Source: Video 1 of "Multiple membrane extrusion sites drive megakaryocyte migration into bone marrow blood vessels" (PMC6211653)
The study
The authors compare the projections that megakaryocytes, the parent cells of platelets, form in culture with those they form in mouse bone marrow, using light microscopy, electron microscopy and electron tomography.

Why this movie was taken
It is the in vitro part of the comparison. Megakaryocytes were isolated from fetal livers of C57/Bl6 mice, enriched on an albumin gradient and placed on fibrinogen-coated glass at 37°C with 5% CO2. No drug treatment is mentioned. Imaging is transmitted-light DIC in grey, with no fluorescent marker. Proplatelets are the thin cell extensions linked to platelet formation. The dish glass carries a raised grid for finding the same cell again; one proplatelet tip was later examined by electron microscopy. Single panel; printed clock from 00:00:00 to 17:08:00 (h:min:s), so about 3 min per distinct image (inferred). A scale bar is at lower right; its label is hard to read (possibly 30 µm).

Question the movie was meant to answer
How do a cultured megakaryocyte and its proplatelets change in shape and arrangement over many hours?

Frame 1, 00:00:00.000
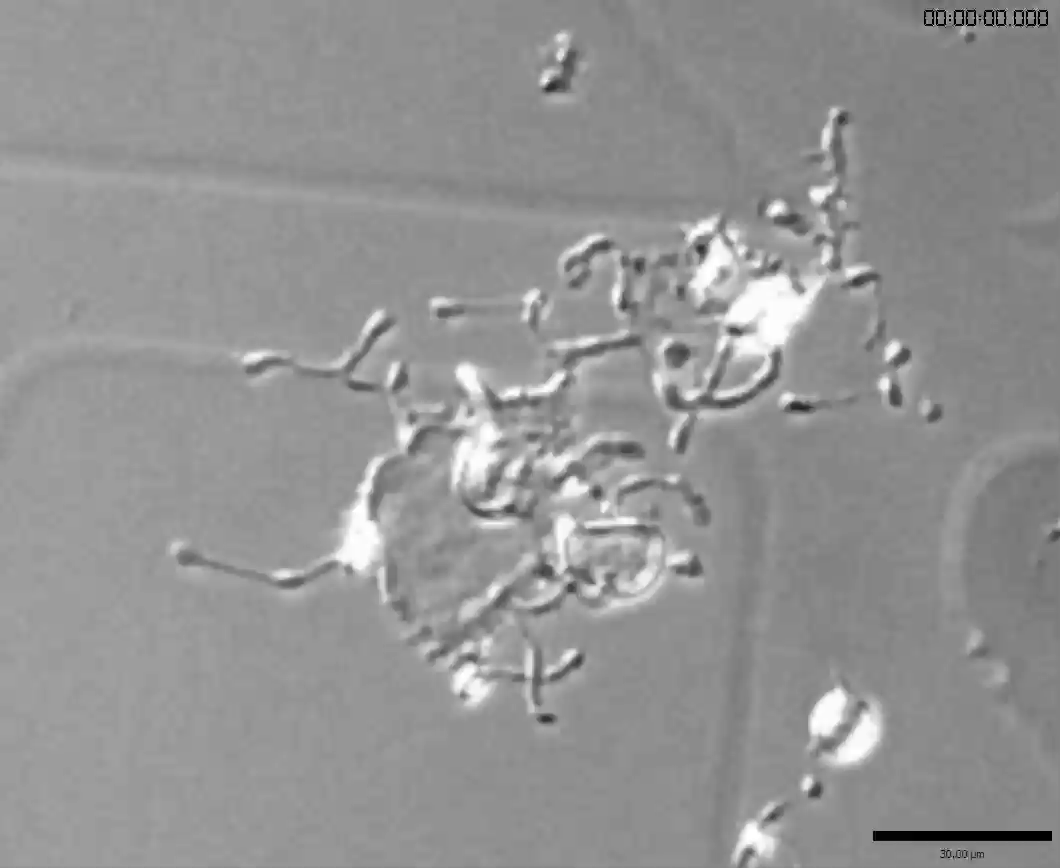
Megakaryocytes are large polyploid cells that turn most of their cytoplasm into platelets. In culture they do this by remodelling the cell body into proplatelets: membrane supplied by an internal reserve, the demarcation membrane system, encloses shafts supported by microtubule bundles. In other work, dynein-driven sliding of those microtubules elongates the shafts, actin-dependent bending creates new branches and ends, and microtubules loop back in the bulbous tips, where platelet-sized units form. Here the cells sit on fibrinogen, an integrin αIIbβ3 ligand, without the vessel walls or blood flow of the marrow, so the movie tests what the cell's own machinery and adhesion can build over many hours.

The process is already well advanced at time zero. Two neighbouring cell masses, possibly two megakaryocytes or one divided into parts, have given much of their cytoplasm to branched, looped shafts, with thick segments joined by finer bridges and many ending in swollen tips a few micrometres wide. Compact, highly refractile bodies remain, probably leftover cell body with the nucleus. Part of the lower mass forms a thin sheet bordered by shafts, which suggests spreading on fibrinogen. A rounder cell nearby shows few extensions. A single frame cannot show which shafts are growing, retracting or already detached.

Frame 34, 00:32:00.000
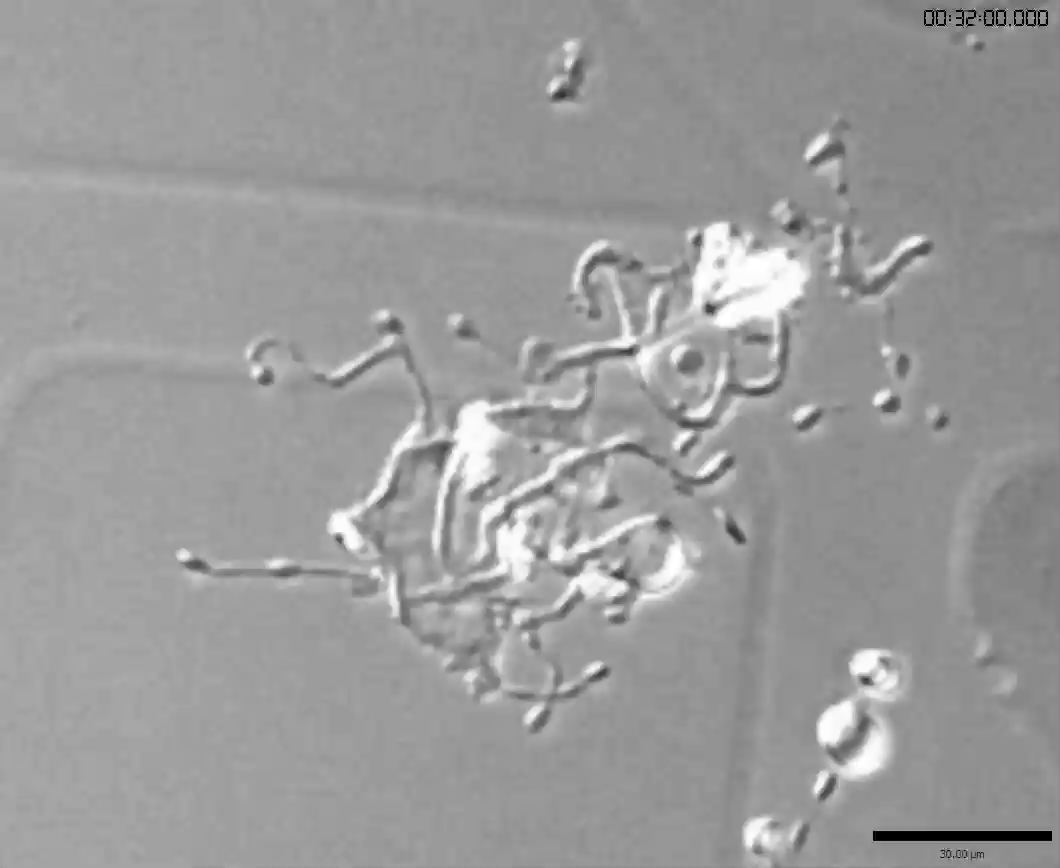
The megakaryocytes are reorganising the proplatelets they already have more than adding to their outer reach. In the lower mass, crumpled shafts around the refractile body open into longer, smoother ones that cross the thin sheet. One tip advances roughly 10-15 µm toward the upper mass, about 0.4 µm/min if it is the same tip throughout. Microtubule sliding fed by cytoplasm from the thick core could produce this, though unfolding of an already formed shaft would look similar.

The upper mass rearranges its loops into ring-like compartments, so shafts bend and possibly join, while its main refractile body persists. One outer swelling curls into a hook, consistent with microtubules bending in a tip, yet a long unbranched shaft nearby barely changes length. Beads beside the upper mass are now linked by threads too fine to follow, so detachment is possible but unproven. Rounded cells pass through or appear nearby without visibly redirecting the network.

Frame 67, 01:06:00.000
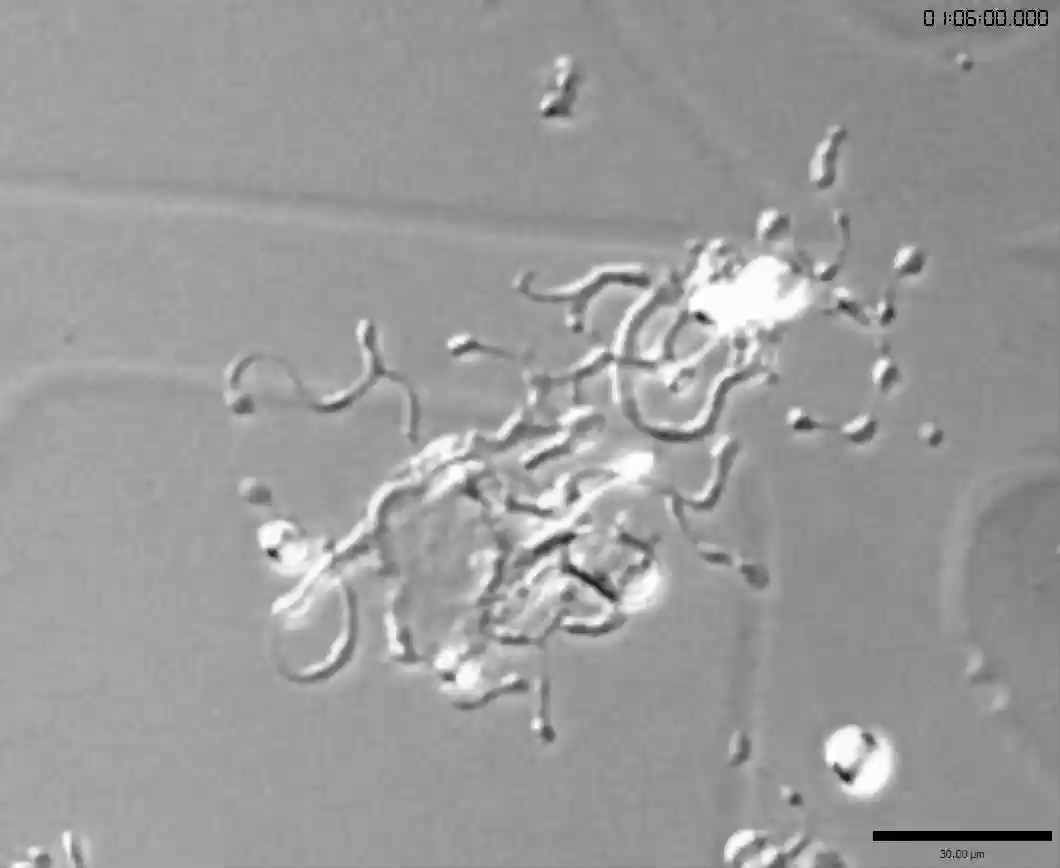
The megakaryocytes are reshaping their proplatelets by bending and redistribution. The lower mass's long outer shaft, nearly steady before, is gone within six minutes, leaving a threaded bead nearer the edge. A new shaft at that corner bends into a loop about 13 µm across by 50 minutes. The old shaft may have folded back or retracted, faster than the roughly 1 µm/min microtubule sliding known from other work; swinging out of focus is also possible. The rounded cell now beside the loop arrived afterward, so it did not trigger it.

Meanwhile the lower mass's compact body near the upper mass spreads out as thick shafts lengthen along the thin sheet's margin, probably supplied by its cytoplasm and membrane.

On the outlying shaft, a bud at the bend becomes a short branch, creating a Y. The upper mass's hook opens out, while its far-side shaft thins into swellings joined by threads. Gaps near two outer pieces suggest separation, but threads below resolution could still connect them.

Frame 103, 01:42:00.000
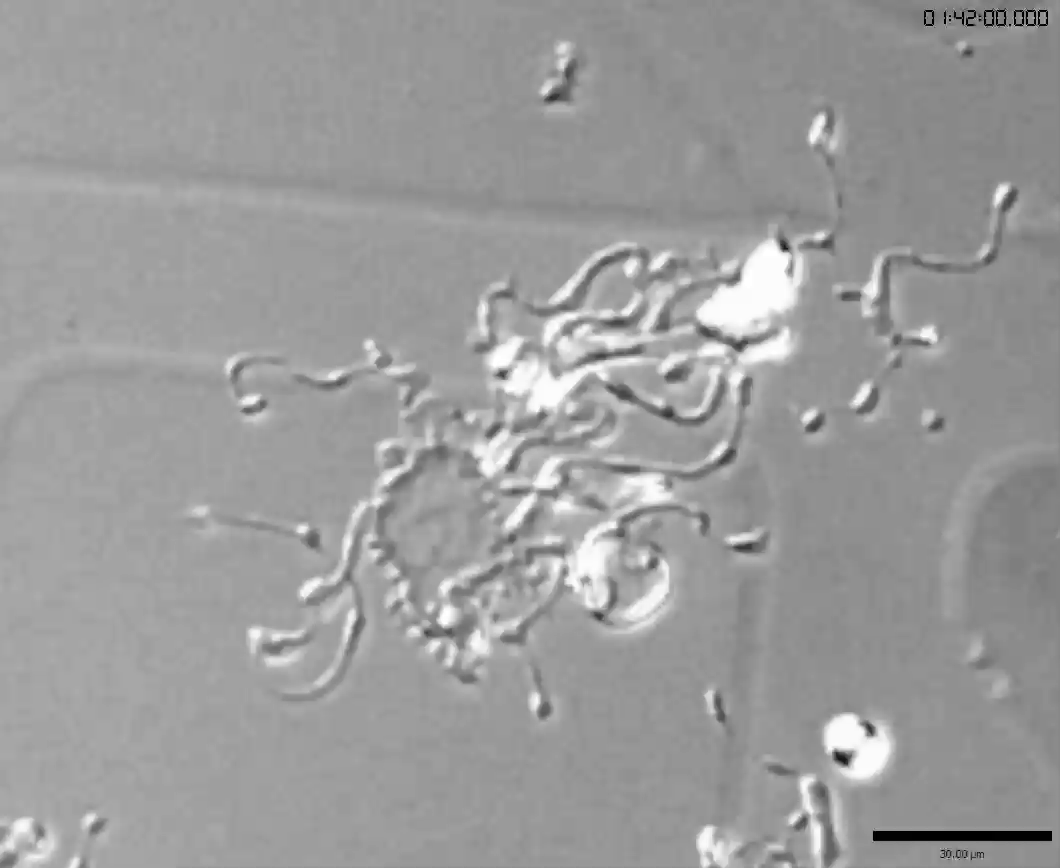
The megakaryocytes keep remodelling their proplatelets, and beading proves reversible. Beyond the upper mass, the chain of swellings smooths into a bent shaft whose tip advances steadily, about 20 µm in 36 minutes. That roughly 0.5 µm/min fits microtubule sliding, with cytoplasm probably flowing back between swellings. A nearby tip that I suggested might have separated is now joined to the mass by a visible shaft, so that gap was misleading.

At the lower mass's corner, the loop opens into free arms. A shaft about 20 µm long appears within six minutes, too fast for sliding alone and so probably unfolded, then swings outward and ends as a dumbbell with no visible connection. Another tip, toward the upper mass, also shows a new gap. Either could be a release or a thread too fine to resolve.

Shafts between the masses lengthen in parallel as the ring opens, and the thin sheet's edge becomes knobbly. The rounded cell appears to migrate along the network and stop between the masses.

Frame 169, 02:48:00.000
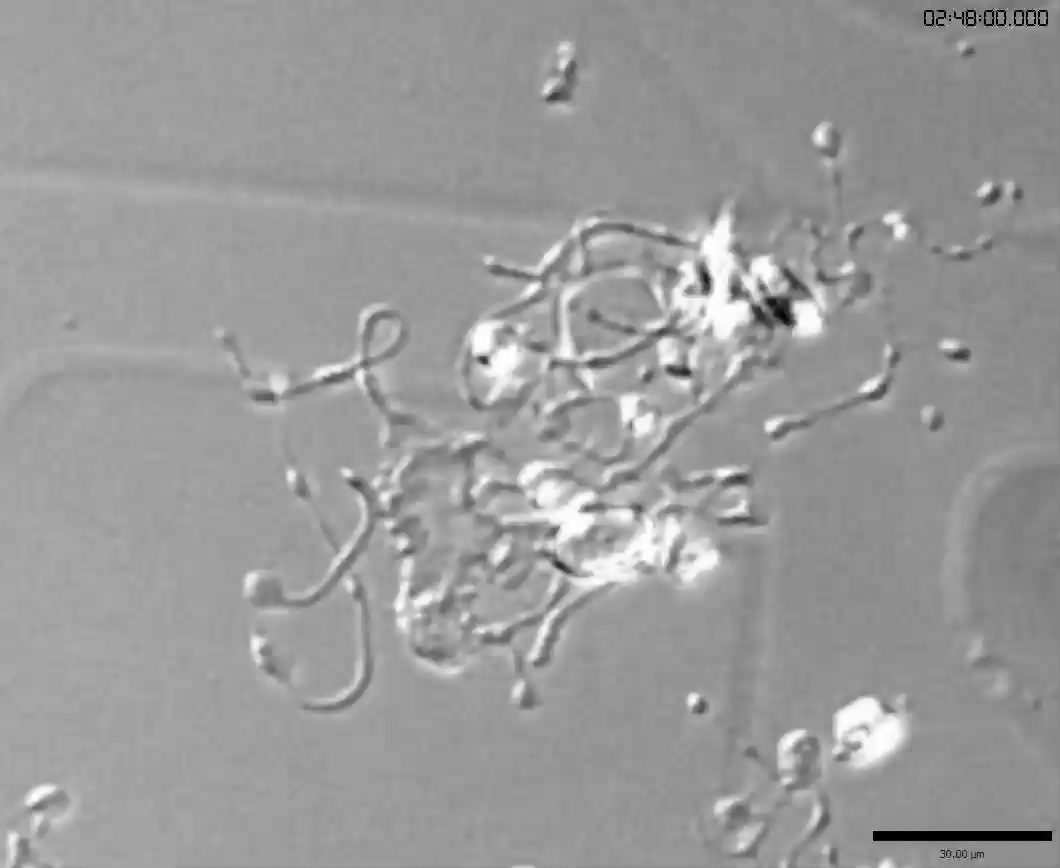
The megakaryocytes keep cycling proplatelets between extended, looped and beaded states, and fine bridges hold parts together longer than earlier gaps implied. Beside the lower mass, a tip I thought might be released rejoins its shaft within minutes, and by 02:16 shafts there bow into a loop about 20 µm across. Stored bending in the microtubule bundle, with actin-dependent forces, could drive this. By 02:36 the loop collapses to short arms beside the lower mass's own rounded, granular core, whose smooth outline then becomes irregular, perhaps because shafts fold over it.

The other "released" dumbbell also needs correcting: a bead now sits on a fine thread joining the corner shafts, so it was probably tethered. The thin sheet narrows, suggesting partial loss of spreading.

The upper mass's far-side shaft parts at a fine thread near 01:58, is whole again by 02:02 and stays continuous until about 02:40. Within eight minutes it then becomes beads and a separate-looking dumbbell as the main refractile body breaks up. Cytoplasm probably drains into the swellings; severing is plausible, but the earlier gap healed, so unseen threads or defocus remain possible.

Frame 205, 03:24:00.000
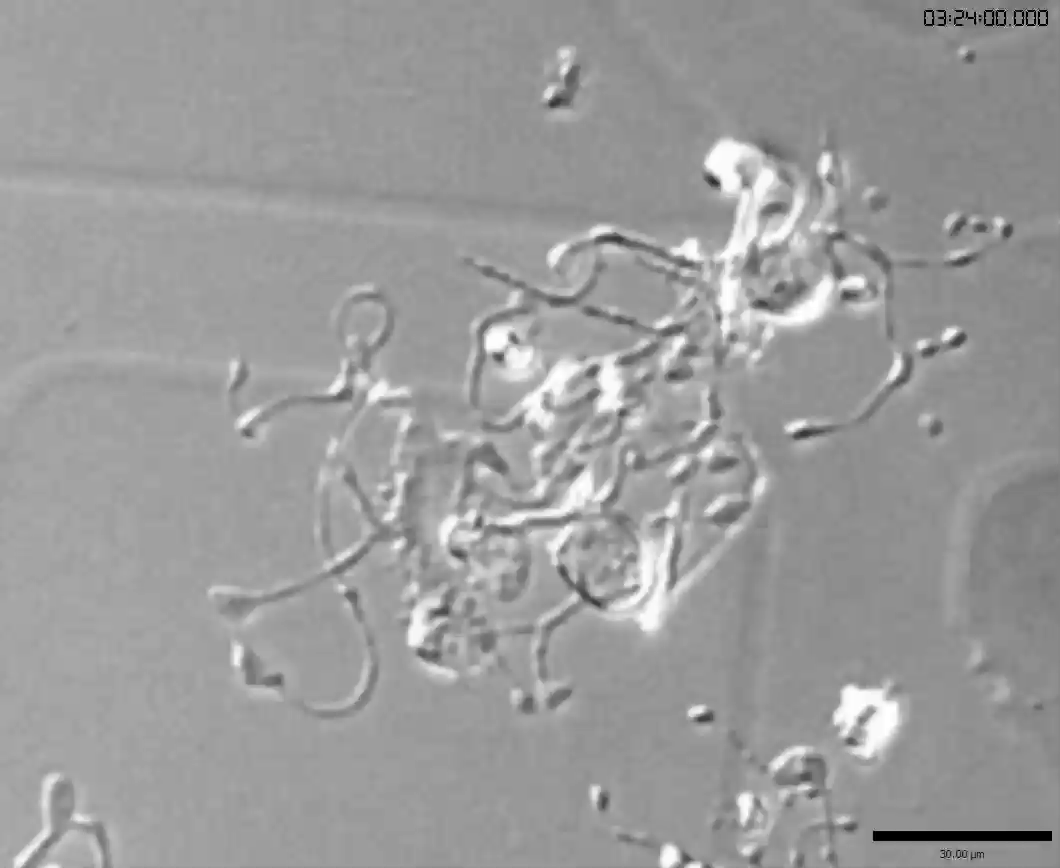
The megakaryocytes are unpacking their dense cores into proplatelets. In the lower mass, the refractile core opens by 03:00 to show a granular, rounded body about 14 µm wide, probably the nucleus with leftover cytoplasm. A loop beside it widens to about 25 µm by 03:12. That is fast for sliding alone, so stored shaft is probably paid out as the microtubule bundle springs open. By 03:24 the loop has folded into an angular shaft reaching toward the upper mass.

The upper mass shows a similar granular body beneath thick, arching shafts, which favours two megakaryocytes, although an overlying cell could look alike. Its refractile body was therefore probably unfolding rather than breaking up, and its separate-looking dumbbell was still tethered: a continuous shaft now joins it.

At the lower mass's corner, a small loop closes to a short arm, then reopens by 03:24, so bending is reversible unless the loop merely turned edge-on. The hooked shafts below stay nearly still, but one tip flattens, perhaps adhering to fibrinogen.

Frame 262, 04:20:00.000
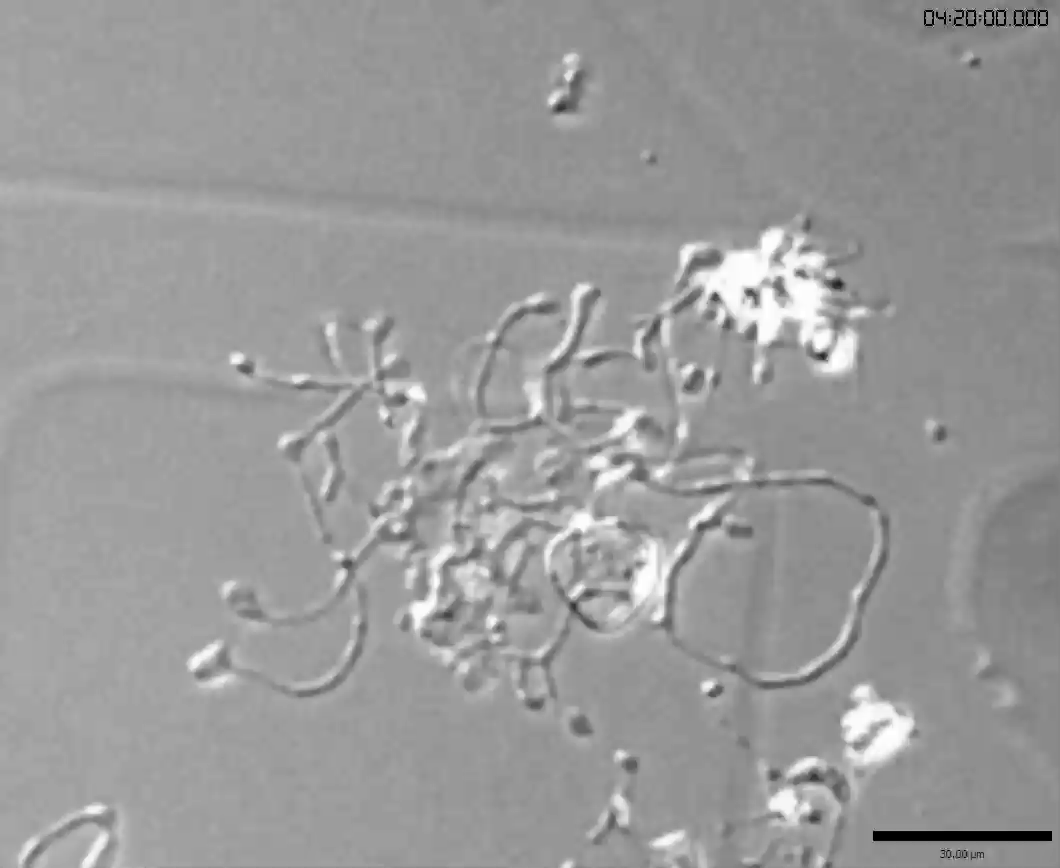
The two masses now behave in opposite ways: the upper megakaryocyte retracts while the lower one extends. Within 20 minutes the upper cell gathers into a compact, refractile body, probably by actomyosin contraction overcoming microtubule support. Its far-side shafts outlast the first contraction, then vanish by 03:44; detachment and retraction both remain possible. From about 04:02 the body puts out knobs and short projections, which suggests renewed extension, although blebbing of a dying cell is not excluded.

The lower cell's angular shaft grows into a loop about 38 µm across. Its contour roughly doubles, quickly until 03:44 and then near 0.4 µm/min, so unfolding of stored shaft probably gave way to microtubule sliding. At the corner, a loop opens into a cluster of short arms, multiplying the free ends.

The hooked shafts hold their course while their tips round into bulbs, so the flattened tip was not firmly adherent. The rounded cell leaves its encircling arc by 04:12, yet the arc persists, so the cell was not holding it in shape.

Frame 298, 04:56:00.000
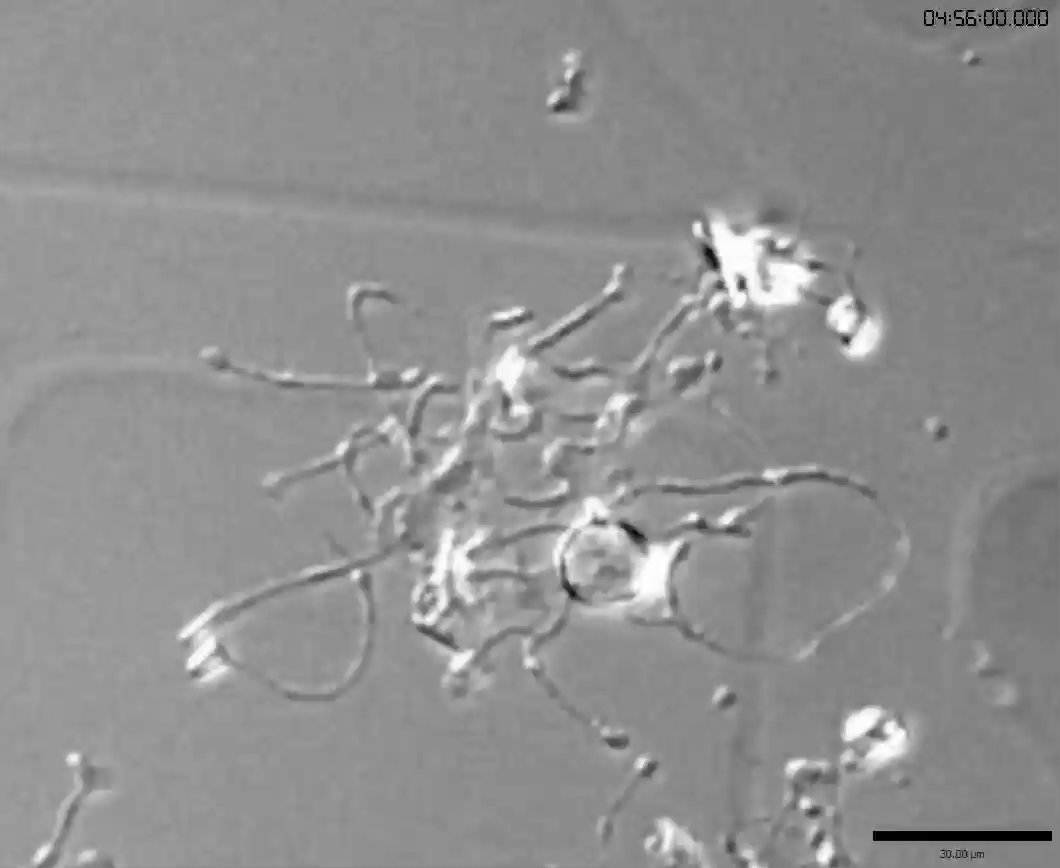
The megakaryocytes are redistributing cytoplasm along existing proplatelets, with little gain in overall reach. The lower cell's large loop keeps growing only slightly, from about 37 to 40 µm across, while its far arc thins to a thread with small swellings. Cytoplasm probably drains into swellings and toward the base, although that arc also faded and recovered around 04:32, so defocus may contribute. Refractile material condenses at a shaft junction and beside the granular body, whose encircling outline tightens from about 19 to 15 µm.

One hooked shaft straightens, bringing its tip against its neighbour's by 04:44. They stay together, which suggests adhesion; fusion cannot be judged. At the corner, arms curl into a ring about 12 µm across, then reopen. Below, a seemingly isolated bead proves to be a shaft's tip, while a short rod near the junction newly lacks a visible link.

The upper cell remains compact and rebuilds no long far-side shafts, weakening the idea of renewed extension.

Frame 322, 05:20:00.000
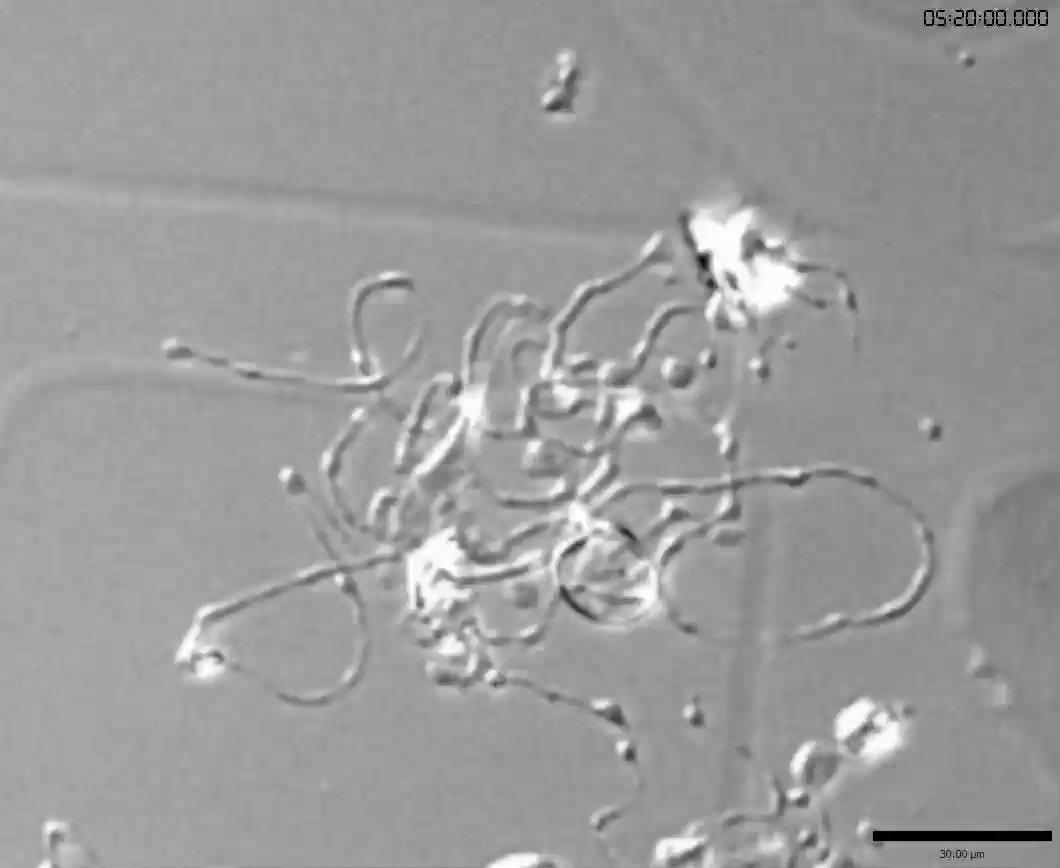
The lower megakaryocyte is turning compacted material back into extended proplatelets. Its refractile shaft junction opens into several arching shafts, and the bright patch beside the granular body disperses by 05:20, probably as folded membrane and cytoplasm spread into neighbouring shafts; another refractile cluster, at the thin sheet, grows. A shaft facing the upper cell briefly bends into a hairpin near 05:08, then straightens, its tip ending about 8 µm closer. That net 0.3 µm/min fits microtubule sliding plus bending, without proving contact.

The large loop's far arc is thick at 05:00, faint at 05:04 and thick again, so its earlier thinning was probably defocus rather than drainage. The apparently isolated short rod was probably part of an arch.

Near the granular body, a faint thread becomes a beaded shaft by 05:16, consistent with cytoplasm entering a fine bridge. The upper cell stays compact, keeping short far-side projections after the rounded cell beside it leaves.

